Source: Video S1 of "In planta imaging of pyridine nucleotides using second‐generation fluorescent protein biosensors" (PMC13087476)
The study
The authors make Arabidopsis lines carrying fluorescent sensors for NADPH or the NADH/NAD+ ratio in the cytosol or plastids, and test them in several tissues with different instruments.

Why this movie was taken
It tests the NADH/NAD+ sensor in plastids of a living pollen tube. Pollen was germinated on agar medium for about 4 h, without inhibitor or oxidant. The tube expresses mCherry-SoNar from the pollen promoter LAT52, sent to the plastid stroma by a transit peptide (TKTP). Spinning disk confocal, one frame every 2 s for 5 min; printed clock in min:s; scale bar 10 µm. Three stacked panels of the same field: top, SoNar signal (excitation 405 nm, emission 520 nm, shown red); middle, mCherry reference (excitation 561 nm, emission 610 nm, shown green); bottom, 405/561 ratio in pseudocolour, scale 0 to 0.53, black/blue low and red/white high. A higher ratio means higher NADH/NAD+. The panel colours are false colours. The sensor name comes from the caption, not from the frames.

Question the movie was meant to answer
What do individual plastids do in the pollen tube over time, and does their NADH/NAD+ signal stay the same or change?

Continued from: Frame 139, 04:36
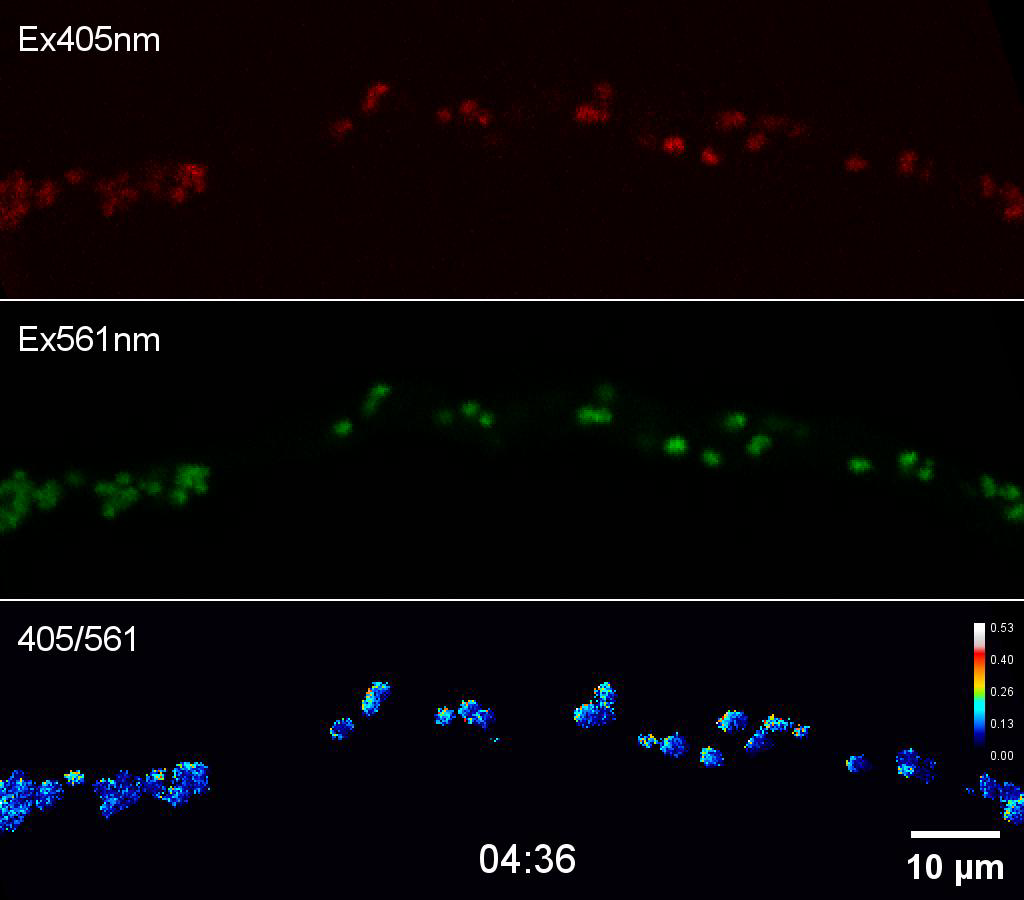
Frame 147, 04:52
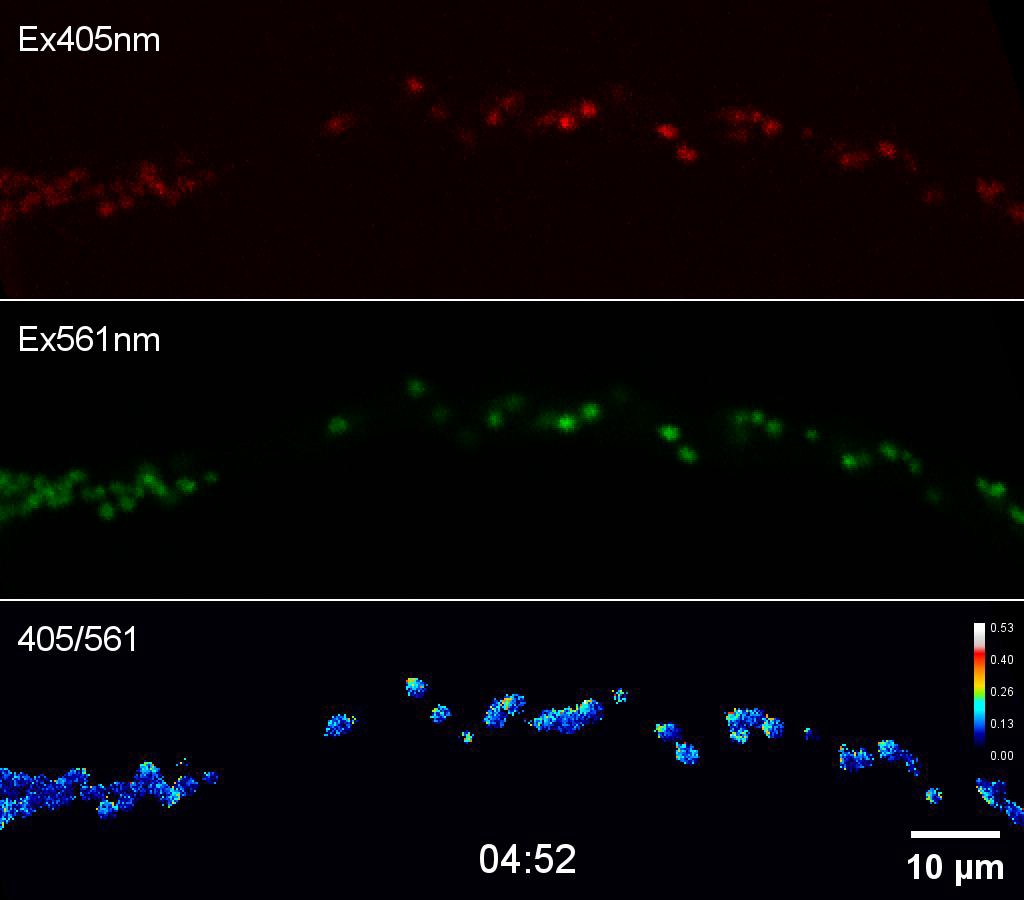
The tube sprints plastids in both directions. A well-labelled mid-tube plastid barely moves until 04:38, then retreats about 12 µm in 14 s, reaching roughly 1.3 µm/s. Further ahead, two plastids go the other way in succession along the flank: one runs about 10 µm from 04:38 to 04:46 at up to 1.5 µm/s, and the next follows from about 04:44, touching 1.4 µm/s, and stops behind it. Forward and backward bursts thus reach similar speeds, fitting abrupt myosin engagement on actin cables of opposite polarity.

The backward runner passes a plastid advancing at about 0.5 µm/s around 04:43, then draws level with a nearly parked one at 04:50 and clears it, so backward traffic can pass a stalled plastid instead of jamming. The forward plastid stalls by 04:50 close to another that has slipped back nearly 3 µm. Further back, a close pair separates, one member creeping forward about 4 µm and the other retreating similarly. The packed rear cluster loosens with little net advance.

The backward runner stays near 0.07–0.09 through rest, sprint and passing, and the two forward sprinters mostly near 0.05–0.08. As their mCherry remains strong, this is the clearest evidence here that fast transport in either direction causes no detectable NADH/NAD+ shift. Patchy high values remain largely in faint plastids.

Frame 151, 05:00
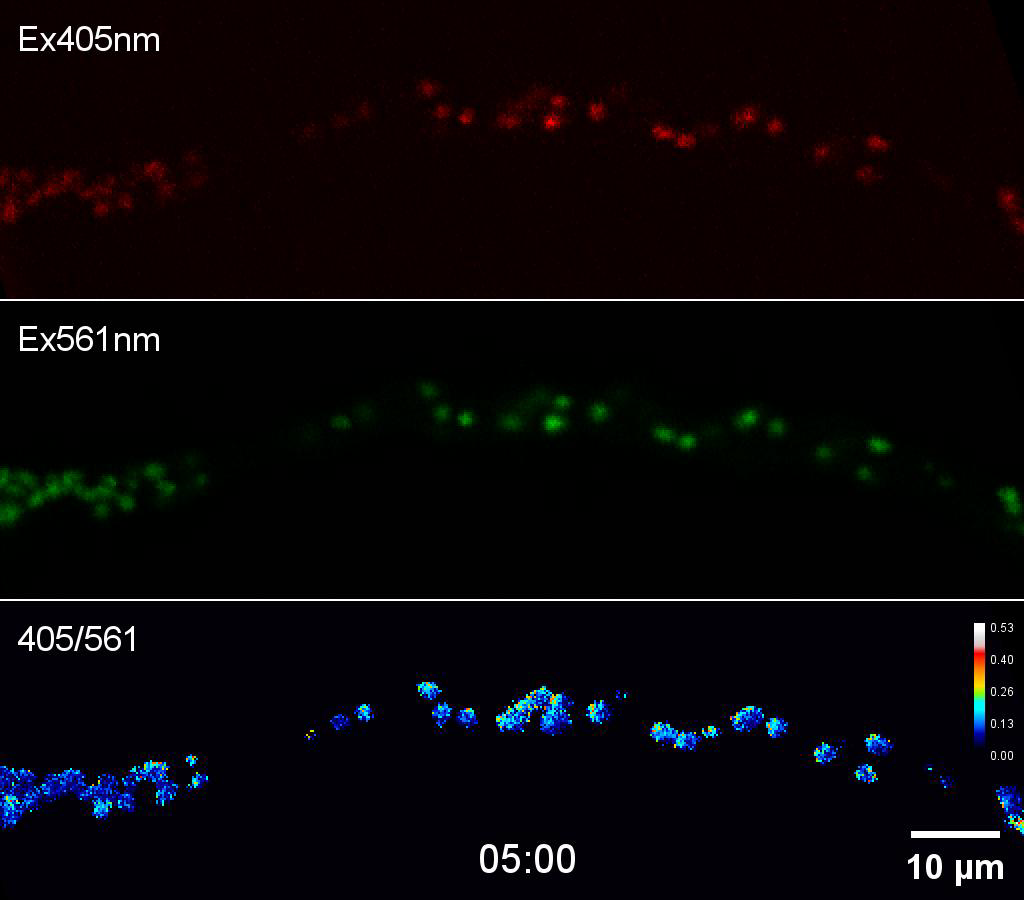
The tube keeps its two-way plastid traffic running to the end, with no sign of slowing. Near the leading groups, one plastid retreats about 8 µm in 8 s, exceeding 1.5 µm/s in the last 2 s and slipping beneath a nearly parked neighbour; this matches the best forward and backward bursts before it, fitting strong myosin engagement. A mid-tube plastid advances about 5 µm alongside a bright one creeping back about 1.5 µm. The bright pair ahead barely shifts, as a dim plastid leaves the next group backward toward it at 0.4 µm/s.

The fast backward plastid starts faint and patchily high, then reads lower as its mCherry strengthens, even while accelerating. A brief high patch ahead coincides with two overlapping plastids.

Over five minutes, plastids vary greatly in movement, while the typical ratio of well-labelled ones holds near 0.07. As a population they show no sustained NADH/NAD+ change, suggesting balanced stromal NADH production and use. Single plastids nevertheless drift smoothly by up to about twofold within tens of seconds; focus probably contributes, but small individual changes remain unresolved, as does lane organisation.

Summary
The pollen tube moves its non-green plastids individually along its length, while SoNar reports the NADH/NAD+ balance in their stroma. "Forward" here is only a convention, because no growing tip is identifiable. Opposed traffic is present from the first seconds (00:14), with forward runs predominating mid-tube. Plastids run, stall, queue and disperse: a chain forms and breaks by 01:08, a jam pulls apart by 01:50, a file compacts by 03:40, and clumps release plastids forward by 04:12. Most runs go at 0.4–1 µm/s, with bursts of about 1.3–1.7 µm/s backward (02:30–02:38, 04:52, 05:00) and up to 1.5 µm/s forward (04:38–04:46). This fits myosin pulling on actin cables of mixed polarity, known from other pollen tubes (PMC6321563), though neither is labelled here. The typical ratio of well-labelled plastids holds near 0.07 for five minutes, which suggests that NADH production and reoxidation stay balanced.

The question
The movie answers the question partly. Its answer on movement is clear: individual plastids move both ways, pass, stall and regroup (00:14, 02:38, 04:12, 04:52). For NADH/NAD+, well-labelled plastids as a population show no sustained change from 00:00 to 05:00, and no dependence on direction or speed; the best single cases are the backward runner and the two forward sprinters of 04:38–04:52. Single plastids are less constant: one drifts from about 0.06 to 0.12 and back to 0.07 in the first 40 s, another from 0.10 to 0.05 (02:48–03:18). Dim plastids scatter both ways, more often high, and several fall to low as mCherry brightens (02:22, 03:36–03:40), so weak signal, focus or motion probably explains most extremes. Small individual changes remain unresolved, as does absolute redox state, because the ratio is uncalibrated, and with no drug or oxidant the movie cannot show that the sensor would respond.

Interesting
1. The rear of the imaged stretch gains plastids: its mCherry rises by nearly half, and fourfold at the very edge, mostly after 02:30, while the total in the field stays steady. The tube may be retaining plastids there, or a passing group may have entered. The gain is fairly certain, its cause is not. Longer imaging that includes tip and grain, with plastid counts, would test this.

2. Fast transport depends on place more than direction. About 2% of tracked movements in the rear cluster exceed 0.4 µm/s, against 13–25% mid-tube, and bursts above 1.2 µm/s occur only further forward, both ways. Crowding seems too weak to explain this alone, because neighbour number matters little once the rear is excluded. The rear may have fewer continuous actin cables. Confidence is moderate, from one tube in one focal plane. Fast 3D tracking with labelled actin, plus myosin XI mutants, could test it.

3. Individual ratios drift smoothly, and one dim rear plastid stays raised (0.10–0.16) from about 03:48 to 04:12. These could be real NADH/NAD+ differences, but a follower reached the same level merely by fading, while other dim plastids read as low as 0.04. A small focus offset between the two channels could give both outcomes; this is a guess. Z-stacks with simultaneous two-channel detection, a ligand-insensitive control sensor and calibration would decide.

